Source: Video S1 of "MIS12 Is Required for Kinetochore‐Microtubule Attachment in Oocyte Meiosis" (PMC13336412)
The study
The authors delete Mis12 in mouse oocytes with a conditional knockout (floxed Mis12 crossed to ZP3-Cre) and compare these with control oocytes (Mis12 flox/flox, no Cre), looking at the spindle, the chromosomes and their attachment to microtubules during meiosis.

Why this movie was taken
It is the control for the matching movie of a Mis12-deleted oocyte. One live control oocyte, injected with mRNA for two markers, is filmed in culture after release from IBMX, which was used to hold oocytes before imaging. EGFP-MAP4 (green) labels microtubules; H2B-mCherry (magenta) labels chromosomes. Single panel. Confocal imaging at 37°C with a 20x objective, 15 z-slices 3 µm apart; whether the frames are projections is not stated. One frame every 10 min; the printed clock runs from 0 to about 16 h 32 min. The scale bar is unlabelled; the matching figure gives 20 µm.

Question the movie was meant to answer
How do the microtubules and chromosomes of a control oocyte change in arrangement and position over the course of meiosis?

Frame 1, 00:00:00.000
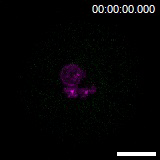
This is a fully grown mouse oocyte, a cell that waits in prophase of meiosis I with its homologous chromosomes already recombined and paired. IBMX holds that arrest by keeping cAMP high and CDK1 low; once it is washed out, CDK1 activity normally rises, the nuclear envelope breaks down and the chromosomes condense into 20 bivalents. Mouse oocytes lack centriolar centrosomes, so many acentriolar microtubule-organizing centres, helped by chromatin-driven nucleation, build the spindle. Kinetochores, where MIS12 helps join centromeric chromatin to the microtubule-binding machinery, must then attach and align the bivalents before homologues separate and a small polar body is extruded. This oocyte keeps its Mis12, so it sets the reference for that sequence.

The oocyte still looks prophase-like. H2B marks chromatin wrapped around a sphere about 11 µm across, most likely the nucleolus, with more chromatin clumped beside it; the brightest spots are probably clustered pericentromeric heterochromatin. Such a chromatin rim is typical of oocytes competent to resume meiosis. MAP4 is faint and spread through the cytoplasm, with no spindle or distinct organizing centre. The nuclear envelope is unlabelled, so its integrity can't be judged directly, but no individual bivalents have resolved yet.

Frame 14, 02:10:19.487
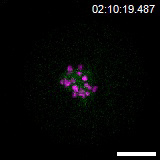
The oocyte has resumed meiosis and is starting to build its spindle. For about 50 minutes the chromatin stayed wrapped around the nucleolus, whose outline had shrunk from about 11 to 9 µm by then; by 1 h it had collapsed into a compact, brighter mass and the sphere was gone. Rising CDK1 activity probably drove this, disassembling the nucleolus and condensing the chromatin through condensin. MAP4 gathered around the chromatin within the same ten minutes. The nuclear envelope is unlabelled, but other mouse oocytes nucleate microtubules when it breaks down (PMC7253481), so it had probably opened by about 1 h.

By 1.5 h the mass had opened into separate compact bodies, most likely bivalents. MAP4 now forms a diffuse cloud among and around the chromosomes, which have spread to about 19 µm across. Microtubules are therefore accumulating locally, probably nucleated by organizing centres and by RanGTP made at chromatin. The array has no clear poles and the bivalents no plate, consistent with early prometaphase. In other mouse oocytes, stable kinetochore attachments come hours later, so MIS12's contribution can't be read from this cloud.

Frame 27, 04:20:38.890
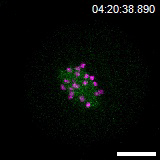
The oocyte is turning its microtubule cloud into an elongated spindle while the bivalents are still being sorted. MAP4 brightened among the chromosomes through about 3 h 20 min, but the cytoplasm brightened too, so part of this rise is probably reporter still being made from the injected mRNA. From 3 h 40 min the array extended beyond the chromosomes at one end, and it now spans roughly 27 µm, with broad, unfocused ends on opposite sides. This is probably early bipolarization: in other mouse oocytes, kinesin-5 slides antiparallel microtubules apart (PMC12457643), and kinetochores help by concentrating the crosslinker PRC1 through NDC80 (PMC7253481), which MIS12 helps anchor.

The clustered bivalents separated into discrete bodies, mostly by 2 h 50 min, then kept shifting. Many now lie along the edges of the array, as when growing microtubules and chromokinesins push chromosomes outward, although the imaging can't fix their depth. Bivalents remain scattered along the long axis without a plate, so this is still prometaphase; their contacts with microtubules are probably largely lateral or unstable. The spindle remains near the oocyte's centre, with no clear migration to the cortex.

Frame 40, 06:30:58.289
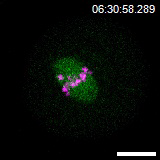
The oocyte has moved into late prometaphase: its bivalents have congressed toward the equator of a now clearly bipolar spindle. At 4 h 40 min they were still scattered. By about 5 h they had largely left one end of the array, and by 5 h 40 min they formed a rough plate across its middle. MAP4 rose strongly in the spindle while the cytoplasm stayed faint, so the microtubules have probably become denser rather than the reporter simply more abundant. The spindle is now a broad-ended barrel about 30 µm long, as expected with acentriolar poles.

In other mouse oocytes, bivalents glide laterally along microtubules before kinetochores gradually gain stable end-on attachments through NDC80, which MIS12 helps anchor. Congression here therefore need not mean that attachment is complete. The plate loosened around 6 h 10 min and one bivalent now lies off it, toward one pole, so alignment is probably still being corrected. The spindle has not clearly migrated to the cortex.

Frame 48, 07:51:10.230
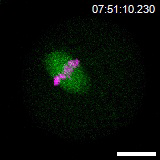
The oocyte has brought its bivalents into a tight metaphase I-like plate and has begun to move the spindle off centre. The bivalent that lay toward one pole was still apart at about 6 h 50 min, but by 7 h no clearly isolated bivalent remained. Those at the plate's edge then drew in, leaving a compact band by 7 h 40 min. This suggests that kinetochores of paired homologues are increasingly pulled toward opposite poles through end-on attachments, the kind MIS12 helps support, though attachments and tension aren't visible here.

The spindle stays about 29 µm long and has shifted roughly 6 µm along its own axis, mostly after 7 h 10 min, with one pole now approaching the nearest cortex. This is probably early migration, which in other mouse oocytes depends on formin-2-nucleated actin (PMC6959240) and lets the later division cut off a small polar body. Homologues have not separated, consistent with APC/C activity still being too low to trigger cohesin cleavage.

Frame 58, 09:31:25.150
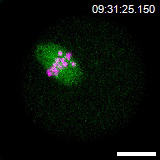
The oocyte keeps moving its spindle toward the nearest cortex, but its bivalents have lost their tight alignment. The spindle moved another 6 µm or so, pole first, in slow steady progress at a nearly constant length of about 30 µm. Its leading pole now lies only a few micrometres from the cortex, as expected if actin is still moving the whole spindle.

The plate began to loosen by 8 h 10 min, was clearly broader by 8 h 40 min and has stayed open. Separate bivalents now lie on both sides of the equator, so the compact band at 7 h 51 min was not a settled metaphase. Kinetochore attachments are probably still being corrected, as Aurora B/C kinases do in other mouse oocytes, although spindle tilt could exaggerate the spread. This is unlikely to be anaphase: the chromosomes remain one central group, not two sets moving poleward, so homologues have probably not separated.

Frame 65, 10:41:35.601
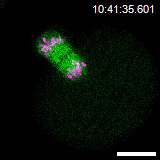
The oocyte has passed through anaphase I and is starting to extrude its first polar body. Its bivalents realigned, drawing together from about 9 h 50 min into a compact plate by 10 h 22 min, which supports the earlier reading of unfinished alignment. Ten minutes later two chromosome sets stood about 11 µm apart; now they are about 18 µm apart, with no chromosome visibly left between them. Attachment was probably good enough to silence the checkpoint, so APC/C activated separase and arm cohesin was cleaved, releasing homologues while sister chromatids normally stay joined at centromeres.

The spindle lengthened from about 28 to 31 µm as the sets first parted, so pole separation (anaphase B-like) added to poleward movement; the next 7 µm came at nearly constant length (anaphase A-like). In the last ten minutes the spindle also moved about 7 µm outward relative to the oocyte, far faster than before, and the outer set now lies in a cortical protrusion. In other mouse oocytes, falling CDK1 activity triggers formin-driven actin that pushes the anaphase spindle into the cortex in this way (PMC6168559). MAP4, weak between the sets at first, is now dense there in a narrower array, suggesting a bundled central spindle that can position cytokinesis. Separation of the two cells isn't yet visible.

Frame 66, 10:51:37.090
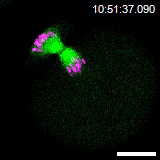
The oocyte is dividing: cytokinesis is pinching the central spindle between the two chromosome sets. In ten minutes the broad MAP4 array, about 11 µm wide, has become two dense cones meeting at a waist of roughly 5 µm, probably squeezed by an actomyosin ring that RhoA activates at the spindle midzone. A thin MAP4-poor line crosses the waist, as in an early midbody, where tightly packed antiparallel microtubules and their crosslinkers can exclude other proteins. MAP4 is much brighter beside it, consistent with bundling and with falling CDK1 activity letting MAP4 bind microtubules better.

The sets moved only about 3 µm farther apart, to roughly 21 µm, so most segregation was already done. The outer set now curves beneath the surface of the forming polar body; the inner set stays clustered just inside the oocyte. No chromosome visibly lags in the waist, so segregation looks clean at this resolution. The membrane is unlabelled, so complete abscission can't be claimed.

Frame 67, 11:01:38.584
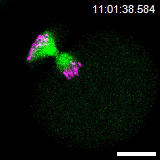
The oocyte is in late cytokinesis I, with the contractile ring still closing on the central spindle. The waist between the two MAP4 cones has narrowed from about 5 to roughly 3 µm, while the chromosome sets remain about 21 µm apart, so segregation is essentially finished and constriction is now the main change. Some MAP4 still seems to link the cones, so the cells are probably still joined by a midbody bridge.

The two sides are becoming less alike. On the oocyte side, MAP4 has lost about a third of its signal and turned mottled, probably as midzone microtubules disassemble before a metaphase II spindle is built, though a small focus shift could contribute. On the polar-body side it stays dense near the waist, with its total nearly unchanged. The outer chromosomes now form a flatter sheet about 16 µm long, probably pressed against the polar-body cortex. The inner set stays clustered, with one chromosome slightly to the side but clearly on the oocyte side, so it isn't a laggard in the bridge.

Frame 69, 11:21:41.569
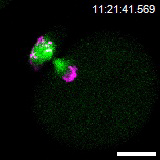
The oocyte is finishing cytokinesis I and dismantling the central spindle on its own side, while the polar body rounds up as a separate compartment. The MAP4 link across the waist has given way to a dark gap of about 2 µm, first open at 11 h 12 min, so few MAP4-bearing microtubules probably still cross it. A dense midbody that excludes MAP4 would look the same, so abscission remains unproven.

The oocyte's MAP4 has fallen to about half its level of 30 minutes ago, leaving a small cone beside the gap, probably a midzone remnant. Its chromosomes, including the one that lay to the side, have gathered into a tight crescent behind the cone, where single chromosomes are becoming hard to tell apart and little MAP4 surrounds them. This resembles interkinesis, the pause that in other mouse oocytes starts about 40 minutes after anaphase I onset and involves partial chromosome decondensation (PMC6680117). Decondensation itself can't be judged here.

In the polar body, the outer chromosome sheet has broken up: chromosomes now lie around and over a rounded MAP4 mass, some near the waist. They have probably lost their ordered, pole-directed attachments as that half-spindle collapses.

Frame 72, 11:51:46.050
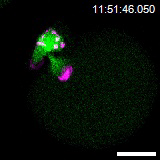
The oocyte stays in the pause between its two divisions, with no new spindle yet. Its crescent has filled in to a compact band about 10 µm long in which single chromosomes no longer resolve, as expected for interkinesis, although clumping and partial decondensation can't be told apart at this resolution. The MAP4 cone beside it has kept its length while losing roughly a quarter of its signal and becoming more diffuse against the chromosomes, so it still looks like a fading midzone remnant. No matching array is visible on the band's other side, so a bipolar spindle hasn't formed; CDK1 activity has probably not yet risen far enough to drive one.

In the polar body, MAP4 has concentrated into a bright core with separate, condensed chromosomes around it, probably a disordered array that keeps microtubules but can't align them. A dimmer MAP4-bearing lobe now extends from this core, ending in a faint H2B outline of uncertain identity, so the polar body is changing shape too. The narrow MAP4-poor gap persists, leaving abscission unresolved.

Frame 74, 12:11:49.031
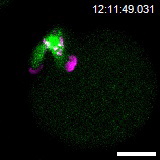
The oocyte has still not built a metaphase II spindle, and the MAP4 beside its chromosomes keeps fading. The cone is now only a dim haze and no array has formed on the far side, so its midzone microtubules are probably depolymerizing. The chromosomes remain one compact mass, with individuals still unresolved, so the interkinesis-like pause continues. The mass is slightly shorter and rounder and has moved about 6 µm, ending nearer the polar body. Cortical actin or turning of the oocyte could cause this.

The polar body is also rearranging. Its MAP4 core persists, but chromosomes have shifted from the outer rim toward the oocyte side, and its lobe has lengthened, with the faint H2B arc still at the tip, probably through continued cortical contractility. The dark gap is no longer visible: polar-body MAP4 now appears to run into the oocyte's haze. Overlap in depth could explain this, so it neither shows reconnection nor settles abscission.

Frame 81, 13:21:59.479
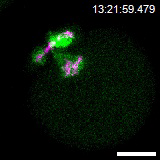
The oocyte has begun building its second meiotic spindle. Its chromosomes stayed a compact mass until about 12 h 42 min, drifting a further 5 µm or so along the cortex. By 13 h the mass had moved back about 7 µm and MAP4 had gathered around it; since then chromosomes have begun to separate again, opening into an irregular cluster about 11 µm across. MAP4 now lies among them and on the far side from the polar body, where none was visible before. This ends the interkinesis-like pause and fits early prometaphase II, with rising CDK1 activity and chromatin-driven nucleation probably making new microtubules, though remnants on the polar-body side may contribute. There are no clear poles or plate, so the loose double grouping is unlikely to mean sister separation.

The polar body's lobe has shortened and rounded, joined to the MAP4-rich core by a narrow neck. H2B brightened in the lobe and now runs through the neck as a strand, so the uncertain arc noted earlier is most likely chromatin. Cortical contractility may be pinching or fragmenting the polar body across its disordered chromosomes. Abscission remains unresolved.

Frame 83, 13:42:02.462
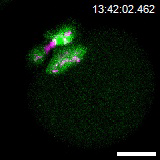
The oocyte has turned its loose MAP4 cloud into an elongated second meiotic spindle within 20 minutes. The array reached about 20 µm by 13 h 32 min and now spans roughly 25 µm, with tapering ends and its long axis roughly parallel to the nearby cortex. This is probably bipolarization, with kinesin-5 sliding antiparallel microtubules apart. It is much faster than in meiosis I. In other mouse oocytes the meiosis II spindle becomes bipolar quickly and largely without NDC80 at kinetochores, helped by more PRC1 in the cytoplasm (PMC7253481), so the speed need not mean better kinetochore attachment.

The chromosomes have been drawn out with it, over about 15 µm along the axis, mostly on the side facing the oocyte interior. With no plate across the equator, this is prometaphase II, and kinetochore attachments are probably still being established. The haze toward the polar body has been absorbed or lost, so remnant microtubules may have contributed.

In the polar body, the MAP4 core has shrunk, and the chromatin strand now seems to stop short of the lobe, though a focus shift could break its outline.

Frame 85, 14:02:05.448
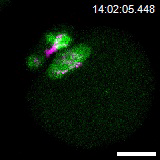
The oocyte is still in prometaphase II, with its spindle slightly longer and its chromosomes unaligned. The MAP4 array has grown from about 25 to 27 µm at much the same width, and its tapered ends are now blunter. This is probably continued microtubule growth and sorting into the broad poles typical of acentriolar spindles. It still lies parallel to the cortex beside the polar body, an orientation normal for meiosis II in mouse oocytes (PMC8448345).

The chromosomes have left the chain they formed along the axis: some line the side facing the oocyte interior, while others lie within the array. They still span roughly 14 µm along the axis, but the growing ends now reach farther beyond them. Alignment lags behind spindle elongation, probably because sister kinetochores are still gaining attachments to opposite poles.

In the polar body, the lobe has become smaller and rounder, and the chromatin strand has stopped short of it throughout. The gap has lasted 20 minutes, but a thin or out-of-focus strand could still cross it, so fragmentation remains unproven.

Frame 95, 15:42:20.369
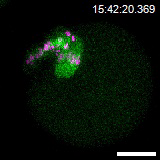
The oocyte has aligned its chromosomes into a metaphase II-like plate. By 14 h 22 min most had left the spindle's edge for its middle, the last two near one end joined by about 14 h 32 min, and a compact band had formed by 14 h 42 min. Other mouse oocytes need about 70 ± 20 minutes for this congression (PMC6680117). The band then opened into a rounder group around 15 h and tightened again by 15 h 32 min. The spindle's apparent length fell from about 26 to 20 µm and recovered to about 24 µm over the same period, so tilt in depth explains this better than lost alignment. No two sets have parted, as expected if EMI2 keeps APC/C inhibited, though arrest isn't shown.

The spindle has turned roughly 25°, so one pole now tucks under the polar body and the other points inward. The polar body barely turned, so the spindle itself rotated, perhaps through uneven cortical actin forces.

In the polar body, lobe and core have rejoined and chromatin spans both, so the earlier gap was not a lasting break. Its MAP4 core is fading. H2B spots between it and the plate have uncertain ownership because the cells may overlap in depth.

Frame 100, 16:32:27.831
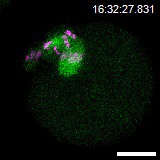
The oocyte is holding in a metaphase II-like state. Over 50 minutes its chromosomes stayed in one compact band of about 12 by 6 µm, still under the polar body in a spindle roughly 20 µm long. Two hours after the last stragglers joined, no sister sets have parted, strengthening the case for EMI2-maintained arrest awaiting fertilization. The band turned slightly within an otherwise steady spindle, probably through small rotations or chromosome adjustments, while bipolar kinetochore attachments presumably hold it together. Attachments themselves remain unseen.

The polar body shows the opposite behaviour: its chromosomes kept shifting around a dimming MAP4 core without forming a plate. The rod of H2B beside the plate changed shape but never joined it, so it more likely belongs to the polar body. Lobe chromatin has drawn in, leaving a narrow H2B gap before the core, though fragmentation remains unproven.

This control has thus completed one reductional-looking division and assembled a second aligned spindle, after temporarily losing alignment in meiosis I.

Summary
A mouse oocyte builds spindles without centrioles, aligns paired homologues through kinetochores, moves the spindle to the cortex and discards one chromosome set in a small polar body. It then builds a second spindle and normally waits for fertilization. Here chromatin surrounding the probable nucleolus collapsed by 1 h, just as MAP4-marked microtubules gathered around it, and resolved into bivalents by 1.5 h. The array elongated from 3 h 40 min. Bivalents formed a rough plate by 5 h 40 min and a tight one by 7 h 40 min, loosened clearly from about 8 h 30 min, and realigned by 10 h 22 min as the spindle approached the cortex. The sets parted within the next ten minutes, probably through separase activity, while the spindle lengthened by about 3 µm and then moved outward into a cortical protrusion. Cytokinesis constricted the central spindle by 11 h 02 min. The oocyte's MAP4 faded and its chromosomes packed together in an interkinesis-like pause. A new array formed from 13 h, was elongated by 13 h 42 min, gained a plate by 14 h 42 min, and held a metaphase II-like plate from 15 h 42 min to the end.

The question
In this control, microtubules go from a faint, dispersed signal to a central cloud, a bipolar spindle, a pinched central spindle and then a second spindle beneath the polar body. Chromosomes go from perinucleolar chromatin to scattered bivalents, an equatorial plate, two separated sets and a second plate in the oocyte. The movie answers this clearly for one oocyte; the frames at 0 h, 7 h 51 min, 11 h 02 min, 13 h 22 min and 16 h 32 min show the main states. Typical timing needs more oocytes, and MIS12's role needs the knockout comparison. Kinetochore attachments, exact chromosome numbers and completed abscission cannot be judged.

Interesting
1. Bivalents lost tight alignment for nearly two hours before anaphase. This may reflect Aurora B/C correcting attachments during migration. The loosening is fairly certain, because the spindle kept its apparent length and tilt alone is therefore unlikely; the cause is not known. A second control oocyte from this study (Movie 5) also loosened its plate, from about 6 h 20 min, and still had a bivalent off it about 20 minutes before separated sets appeared, so this is not peculiar to one cell. Kinetochore tracking in 3D, cold-stable microtubule assays and low-dose Aurora inhibition could test it.

2. After division, MAP4 stayed dense in the polar body while on the oocyte side it fell to about a third within an hour, not rising again until about 13 h. The two compartments may differ in CDK1 activity or microtubule turnover. The asymmetry is clear, though depth, reporter concentration and near-saturated signal could contribute. A CDK1 sensor and photoactivatable tubulin in each compartment would test this.

3. The second spindle formed roughly parallel to the cortex, then turned about 25°, placing one pole under the polar body. Uneven cortical actin flow might drive this. I am moderately sure of the turn, since tilt in depth and overlap with the polar body could mimic part of it. Imaging F-actin with full 3D stacks, with Arp2/3 or myosin II inhibited after polar-body extrusion, could test it.

